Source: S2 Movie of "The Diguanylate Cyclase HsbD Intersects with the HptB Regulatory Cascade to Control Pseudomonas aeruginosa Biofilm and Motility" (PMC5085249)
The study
The authors examine HsbD, an enzyme that makes the second messenger c-di-GMP, and test whether and how it works with the HptB signalling pathway in biofilm formation and motility. They use deletion mutants, protein interaction assays and fluorescence microscopy.

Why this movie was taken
It belongs to the time-lapse work on where HsbD is in the cell. Wild-type strain PAK cells co-express HsbD-YFP (green) and FlhF-RFP (red); FlhF is a GTP-binding protein already known to control flagellum placement. Cells grow on an agarose patch with LB, IPTG and arabinose (inducers) and antibiotics, under a 100x oil objective. Single panel: both fluorescence channels overlaid on phase contrast (cells dark); overlapping green and red look yellow to orange. S1 Movie has the same caption, so what distinguishes the two is not stated. The frames shown have no printed clock or scale bar, and the frame interval of the movie is not given.

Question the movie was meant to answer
Where are HsbD and FlhF in the cell, relative to each other, and does this change as cells grow and divide?

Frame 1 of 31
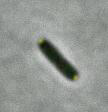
A single rod-shaped *Pseudomonas aeruginosa* cell holds HsbD and FlhF together at both of its poles. HsbD joins two GTP molecules into c-di-GMP, a messenger that generally favours biofilm formation over swimming. In other work, the HptB pathway influences that choice through a phosphorelay ending in the regulators HsbR and HsbA, and FlhF, a GTPase related to signal-recognition-particle proteins, marks the pole where this species builds its single flagellum. An enzyme sharing FlhF's site could raise c-di-GMP close to the flagellar machinery, though this movie does not measure c-di-GMP.

HsbD-YFP and FlhF-RFP signals overlap in one compact spot at each cell tip, while the cell body carries only a weak, diffuse HsbD-YFP-like signal, probably protein not held at the poles. Overlap at this resolution shows a shared location, not binding, and induced expression may help fill both poles. Two occupied poles would also suit a cell preparing to divide, with each daughter inheriting one marked old pole, but the rod shows no clear constriction yet. Division will make two new, initially unmarked poles, so the test is whether the proteins appear there, and whether they arrive together or one first.

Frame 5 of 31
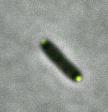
The cell becomes unequal at its two ends: one pole roughly doubles its HsbD and its FlhF, while the opposite pole gains only a little HsbD and hardly any FlhF. Neither pole is clearly richer at the start. The combined signal at the richer pole then climbs over successive frames and stays in one compact spot at the tip, so the proteins are most likely being captured by something fixed there. Newly made, induced protein could diffuse through the cytoplasm and stick preferentially where binding sites or FlhF are already abundant. That pole may be the older, flagellated one, but neither pole age nor a flagellum is visible here. Transfer from the other pole is less likely, since its signal shows no loss. A slight tilt of the rod bringing this tip into focus could also contribute.

The overlap shifts toward HsbD-YFP at both poles before frame 5. At the richer pole this lasts one frame, too fleeting to show FlhF leaving, whereas the poorer pole is still somewhat HsbD-weighted at the end. HsbD therefore does not begin by draining from the poorer pole. The rod has not clearly lengthened or constricted, so this asymmetry appears before any visible division.

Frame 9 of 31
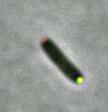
HsbD and FlhF begin to separate at the poorer pole: HsbD fades there while FlhF stays, so the two no longer share both ends equally. The overlap at that tip shifts from HsbD-YFP-rich through mixed to mostly FlhF-RFP. HsbD-YFP there falls by about 70% overall, with the steepest loss in the last two frames, while the spot at the richer pole grows larger and stays strong in HsbD-YFP. General YFP bleaching is therefore unlikely. FlhF presence alone does not seem to hold HsbD at a pole; HsbD probably needs another partner or state, or its sites at the richer pole outcompete those at the poorer one. One candidate partner is phosphorylated HsbA, which in other work binds HsbD and promotes its polar placement (PMC6482189). Some FlhF may also be arriving as HsbD leaves.

HsbD released from one tip could diffuse through the cytoplasm and be captured at the other. The order argues against this as the main source, because the richer spot reaches its larger size before the poorer pole loses most of its HsbD, although its near-saturated signal could hide a later gain. New synthesis remains a simple way to feed it. The rod lengthens slightly without clear constriction, so HsbD becomes more one-sided than FlhF before any visible division.

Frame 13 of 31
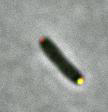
FlhF builds up at both poles, while HsbD stays one-sided. At the HsbD-poor pole, the faint FlhF-RFP patch tightens into a stronger spot and HsbD does not visibly return, which strengthens the idea that FlhF alone is not enough to hold HsbD there. At the HsbD-rich pole, the overlap shifts from HsbD-dominated toward an even mix because FlhF-RFP climbs while HsbD-YFP stays nearly level. FlhF is therefore still being recruited to a pole already full of HsbD, and the two do not appear to exclude each other. Late in the interval FlhF seems to show along one side of the spot, but coarse colour compression at this tip prevents reading it as a separate neighbouring site.

Continued FlhF synthesis and slow RFP maturation could raise FlhF at both ends. Some HsbD release or YFP bleaching at the rich pole is also possible, since the near-saturated spot hides modest losses. The rod lengthens by about 6 to 7%, more than in the previous interval, but shows no clear constriction, so no new poles exist yet to test.

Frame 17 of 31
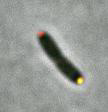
The cell now begins to divide: the rod has lengthened by roughly a tenth, and a shallow waist forms at its middle, first hinted at along one flank and then clearer as the midcell turns paler. Division in this species is generally driven by an FtsZ ring directing inward wall synthesis, so this waist is probably the start of septation, although a slight bend also accentuates it.

Neither HsbD nor FlhF forms a clear spot at the waist. The faint warm tint there is no stronger than the paler, thinning cell body could explain, so recruitment to the future poles, if it occurs, has not visibly begun this early in constriction.

FlhF keeps building at the HsbD-poor tip, becoming a brighter cap without HsbD returning. If division finishes at this waist, the daughters would inherit unequal old poles, one rich in both proteins and one with mainly FlhF. The rich pole drifts slightly further toward FlhF, consistent with FlhF accumulation or modest YFP loss.

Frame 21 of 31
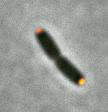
The cell is committing to division: its envelope folds inward from both flanks while the two halves keep elongating. The rod gains roughly another tenth in length and its shallow waist deepens steadily into a clear notch, which supports the earlier reading of septation over simple bending. Wall synthesis at the septum is probably building the two new poles now. Phase contrast cannot show whether the cytoplasm is still continuous, but closure would end protein exchange between the halves.

HsbD declines at the rich pole: its YFP signal falls by about a fifth while FlhF-RFP there changes little, so the spot becomes more FlhF-weighted and shrinks slightly. Accumulating FlhF alone therefore does not explain the shift; HsbD release, YFP bleaching or a small focus change could. FlhF's cap at the opposite pole takes on a slight mixed tint, but this fluctuates too much to establish HsbD's return.

Neither protein forms a distinct focus at the waist, so even this deeper constriction has not visibly recruited them to the future poles.

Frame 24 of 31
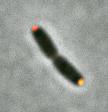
The cell is nearing separation: its septum has narrowed the waist until midcell looks pale across its full width, while the two halves keep lengthening at about their earlier pace, adding some 6 to 7% in three frames. Constriction therefore proceeds without slowing growth. The halves now look like two rods joined end to end, so inward wall growth is probably shaping both new poles, although phase contrast cannot show whether the cytoplasm has sealed.

FlhF becomes more dominant at the HsbD-poor old pole, where its cap brightens and loses the mixed tint seen earlier, so that tint was not a lasting HsbD return. At the rich pole, HsbD's share jumps for about one frame and then falls back to about where it began, with slightly less HsbD-YFP than before. A jump this brief is more likely a small focus change or image compression than real exchange of HsbD, so it does not overturn the slower decline.

The waist's faint tint shifts without forming a focus, so neither protein has visibly reached the new poles. The daughters still appear set to inherit unequal amounts of HsbD.

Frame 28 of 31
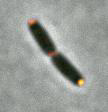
FlhF now gathers at the division site, where the two new poles are forming, and does so before any clear HsbD accumulation there. A faint warm tint at the waist strengthens over the last few frames into a distinct FlhF-RFP band across the septum, starting on the flank of the HsbD-poor half. Thinning of the cell alone no longer explains it. FlhF probably recognises a landmark on the septal membrane or wall, drawing on newly made or cytoplasmic protein, since both old poles keep their FlhF. Image blockiness prevents assigning the band to one daughter or both.

This answers the arrival question so far: FlhF comes first, and its presence again does not immediately bring HsbD. A weak HsbD-YFP signal could be hidden. The HsbD-poor old pole broadens and takes on a mixed tint only at the end, too briefly to show HsbD returning, while the rich pole keeps both proteins.

The halves lengthen further but remain attached.

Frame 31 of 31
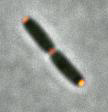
FlhF stays at the division site as the daughters prepare to part, which supports real recruitment to the forming poles. Its FlhF-RFP band persists in every frame, strengthens at first and then holds as a compact patch filling the junction, with no clear HsbD-YFP focus joining it. FlhF is probably held by a landmark at the septum, but one patch cannot show whether both new poles carry it. In a related bacterium, *Shewanella*, the landmark HubP, the counterpart of FimV, gathers in the division plane and its GTPase partner FlhF often appears there in cells making both (PMC11236974).

Both halves lengthen by another 6 to 7% and come into line, and the junction narrows further by the last frame, yet they remain attached. At the rich old pole, an already FlhF-weighted mix loses some more HsbD-YFP; HsbD release or YFP bleaching could explain this, and a dip and partial recovery in the last two frames urges caution. The opposite pole stays FlhF-weighted but keeps a weak mixed tint in every frame, so a little HsbD may have come back there.

The movie ends with FlhF at both old poles and the septum, and HsbD mainly at one old pole. Whether HsbD later follows FlhF to the new poles remains unseen.

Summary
HsbD makes c-di-GMP, which generally favours biofilm formation over swimming, and FlhF marks the pole where the flagellum is built. This one cell grows, redistributes both proteins and nearly divides. No frame interval is given, so times are frame numbers.

At frame 1 the two proteins share both poles about equally. By frame 5 one pole has roughly doubled both. By frame 9, HsbD has faded from the other, where FlhF remains. Capture at the richer pole of newly made protein diffusing through the cytoplasm could produce this; transfer from the other pole is possible, but the richer spot enlarges before the poorer pole loses most of its HsbD. By frame 17, FlhF is more prominent at both old poles and a waist appears. The envelope then folds inward, and midcell is strongly narrowed by frame 24. From about frame 26 FlhF appears at the septum, and it stays there to frame 31 without a clear HsbD focus. The cell ends about two-thirds longer, its halves still attached. HsbD at the rich pole falls well below its peak by the end, apart from a brief flicker at frame 22.

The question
The movie answers this partly. Both proteins are polar and share sites, but their distributions diverge as the cell grows. They overlap at both poles in frame 1. By frame 9 HsbD is mainly at one pole while FlhF marks both, and this persists in frames 17 and 24. FlhF then reaches the division site without clear HsbD, while a weak mixed signal at the HsbD-poor pole (frames 28 to 31) leaves open a small HsbD return.

The companion S1 movie supports this order: HsbD leaves one pole while FlhF stays, HsbD then clearly returns to that pole around separation, and FlhF shows faintly at the new poles without clear HsbD. HsbD loss from a pole is therefore reversible in that cell.

FlhF does not appear sufficient to hold much HsbD at a pole. Phosphorylated HsbA, reported to bind HsbD and promote its polar placement (PMC6482189), could be the missing factor. The movie cannot show binding, or whether HsbD needs FlhF. It follows one cell with induced fusions, and ends before separation.

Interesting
1. HsbD becomes one-sided before visible constriction, so the daughters may inherit unequal HsbD and perhaps different c-di-GMP levels. I am fairly confident of the asymmetry in this cell, but its consequence is a guess. In S1 the loss comes in similar frames although that cell is already constricting, so its timing may not follow division. In other work, the *P. aeruginosa* daughter inheriting the flagellum has less c-di-GMP, because the c-di-GMP-degrading enzyme Pch sits at that pole (PMC3861689). Test: follow many lineages with a c-di-GMP biosensor, native-level HsbD fusions and flagellar staining.

2. FlhF reaches the septum before the daughters part, perhaps by recognising a landmark that prepares the new poles. I am confident of the late septal signal, but not of which daughter carries it. FimV is a candidate, since *P. aeruginosa* needs it to bring the pilus protein PilO to midcell (PMC5285504). Test: add membrane dye and an FtsZ marker, then delete FimV.

3. HsbD declines at the HsbD-rich pole late in the cell cycle while FlhF stays high, which could mean that HsbD is released. Confidence is low, because YFP bleaching, saturation early on and small focus changes could look similar. Test: quantify the channels separately with bleaching controls and swapped fluorophores, and measure HsbD exchange by photobleaching recovery.

